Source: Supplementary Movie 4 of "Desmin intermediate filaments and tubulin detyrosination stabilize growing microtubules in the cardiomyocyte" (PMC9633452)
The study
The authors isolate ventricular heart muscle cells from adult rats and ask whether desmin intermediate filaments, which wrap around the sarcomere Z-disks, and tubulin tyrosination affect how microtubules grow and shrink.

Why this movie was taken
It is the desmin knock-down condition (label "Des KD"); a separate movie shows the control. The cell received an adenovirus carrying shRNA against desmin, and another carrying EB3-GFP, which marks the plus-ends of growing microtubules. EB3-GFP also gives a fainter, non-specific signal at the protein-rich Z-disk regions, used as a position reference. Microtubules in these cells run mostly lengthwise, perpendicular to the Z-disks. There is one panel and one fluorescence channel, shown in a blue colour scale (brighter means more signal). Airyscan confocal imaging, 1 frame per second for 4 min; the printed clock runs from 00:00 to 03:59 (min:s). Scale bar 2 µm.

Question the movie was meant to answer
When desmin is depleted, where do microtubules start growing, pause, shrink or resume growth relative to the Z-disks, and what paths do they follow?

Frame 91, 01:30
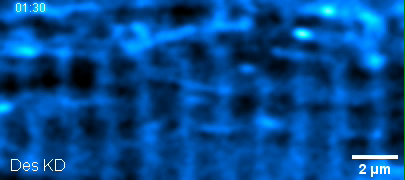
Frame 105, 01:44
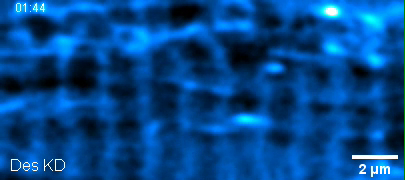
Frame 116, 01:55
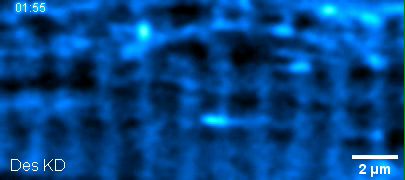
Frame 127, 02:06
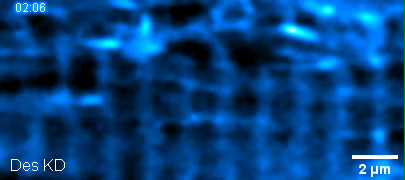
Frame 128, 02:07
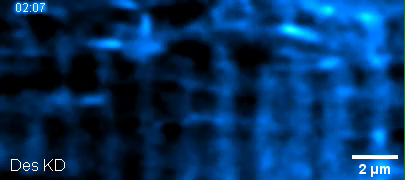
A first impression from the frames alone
A mid-sarcomere stall site later becomes a site where growth starts. The first central plus-end stalls between two Z-disks at 01:16-01:24, almost loses its EB3, and then resumes. About 80 s later, at 02:41-02:48, a diffuse EB3 focus appears within a few tenths of a micrometre of that place and separates into two. One part grows on in the first comet's direction. The notes report both events but do not connect them. Established work shows that GTP-tubulin islands and repaired lattice damage can act as rescue sites. A stall could leave such a mark here, or a fixed structure such as a mitochondrial or sarcoplasmic reticulum contact could cause both events. Chance coincidence is possible with one pair.

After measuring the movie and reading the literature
Growth restarts near an earlier stall, probably chance
In one heart muscle cell a growing microtubule tip paused between two Z-disks and, about 80 seconds later, new growth appeared at nearly the same spot, but this happened once among 38 scored starts, which is what chance would give.

The two events share a place once: 1 pair among 38 scored growth starts in this movie. Two tests the stall-mark idea needs came out against it, and the labelling and laser tests cannot be run on these files.

What is seen: a microtubule tip grows rightward along a central lane of a desmin-depleted cell and almost stops midway between two Z-disks. Between frames 78 and 86 it moves about 0.13 um and loses part of its EB3, then brightens and continues. About 80 s later EB3 gathers at the same place. A diffuse signal drifts left as one comet. At frames 169-170 a second, rightward comet becomes visible 0.1-0.2 um from the old stall and takes the first tip's lane. Drift and the dark-frame glitch do not produce this; a mild sharpness dip may contribute to the stall's dimming.

Does the stall explain the start? First, starts within 0.35 um of an earlier resumed stall number 1 in this movie against 1.3 by chance, and 3 of 73 against 3.0 over four movies. A looser radius leans the other way (9 against 5.6, p=0.09), so weak clustering is not excluded. Second, the first microtubule's faint EB3 trail vanishes just before the new growth, which at first suggested shrinkage and rescue. But the trail is lost on both sides of the site, and first on the left. Shrinkage halted and rescued at the site should have spared the left part. Third, the site returns to its earlier brightness in between. Published GTP-tubulin islands recruit EB1, so a strong lasting island might have shown; a weak one would not.

A fixed local contact could cause both events. A later faint leftward signal crosses the place without stopping, which counts mildly against it.

My explanation is coincidence in a shared lane (about 65%), then a fixed contact (18%), then a stall-derived rescue mark (10%). These are judgements; no mechanism was tested.

The source paper already reports that desmin loss removes the Z-disk bias of pauses and nearly that of rescues, and its Discussion proposes defect-based rescue. Its Fig. 2d appears to show the neighbouring lane of this movie. It does not compare stalls with later starts. That comparison is all that is new, and here it shows no excess. The result is a chance-compatible single case in one cell.

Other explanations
All probabilities are judgements; mechanism is untested for every one.

1. Fixed local structure (SR or mitochondrial contact, nucleation or crossing point) that slows tips and also starts growth, about 18%. FOR: same x within about 0.2 um for 1 stall and 1 start; two opposed comets leave together; loose-radius counts lean above chance. AGAINST: no label; no excess at the preset radius; a faint leftward signal crosses the site at frames 194-200 (250, 248, 238, 230 px) without stopping.

2. Rescue of the same microtubule at a mark left by the stall, about 10%. FOR: R1's trail is lost along its own path (strip loss -93, lowest 0.01% of the field), EB3 then rises at the site within seconds, and R2 grows in R1's direction. AGAINST: the loss is not ordered right to left and includes lattice left of the site; no EB3 remains at the site; L1 runs the wrong way for a simple rescue.

3. One comet entered from another plane or from the right, about 7% as sole explanation. FOR: faint signal steps up at x=256-248 (frames 153-154) before x=244 (frame 158). AGAINST: R2 shows no signal leading into it from the left. Single-plane imaging leaves this open.

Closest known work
Nearest: PMC9633452 (source, opened). Same: off-Z pauses and rescues after desmin knock-down, and the lattice-defect rescue idea. Different: it does not relate a later start to an earlier stall position. What is left as new is only that comparison, with 1 pair and no excess.

PMC3260198 (passages read): GTP-analogue islands promote rescue in vitro, median regrowth time 6 s from islands. Islands are engineered, not left by a stall.

PMC7280784 (passages read): CLASP-mediated lattice repair after laser damage in vitro. It cites Aumeier 2016, Self-repair promotes microtubule rescue, which I did not open.

PMC13229199 (passages read): GTP-tubulin islands recruit EB1 and promote rescue; EB1 puncta along microtubules in spastin-expressing cells.

PMC6035287 (passages read): stalling at barriers and its suppression of catastrophe by CLASP in vitro. No memory of stall sites in the passages read.

I found no paper mapping stalls to later starts in cardiomyocytes in the searches made; the search covers only the open PMC part.

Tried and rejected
A right-to-left retreat of R1's lattice ending at the stall looked promising. It was rejected because step times are not ordered and the left side is lost first.

The first tracker missed the known pair and was discarded. Its single E331Q hit with phase-null p=0 did not hold with the working tracker (p=0.68).

The dark-frame glitch and global defocus were rejected as the whole cause, though a small sharpness dip does coincide with the stall's dimming.

A third start at the site near frame 196 was suspected from a check. It was rejected because the faint leftward signal is already right of the site at frame 194.

My first draft said that R2 later crosses the site. That was wrong, since R2 starts there, and it is removed.

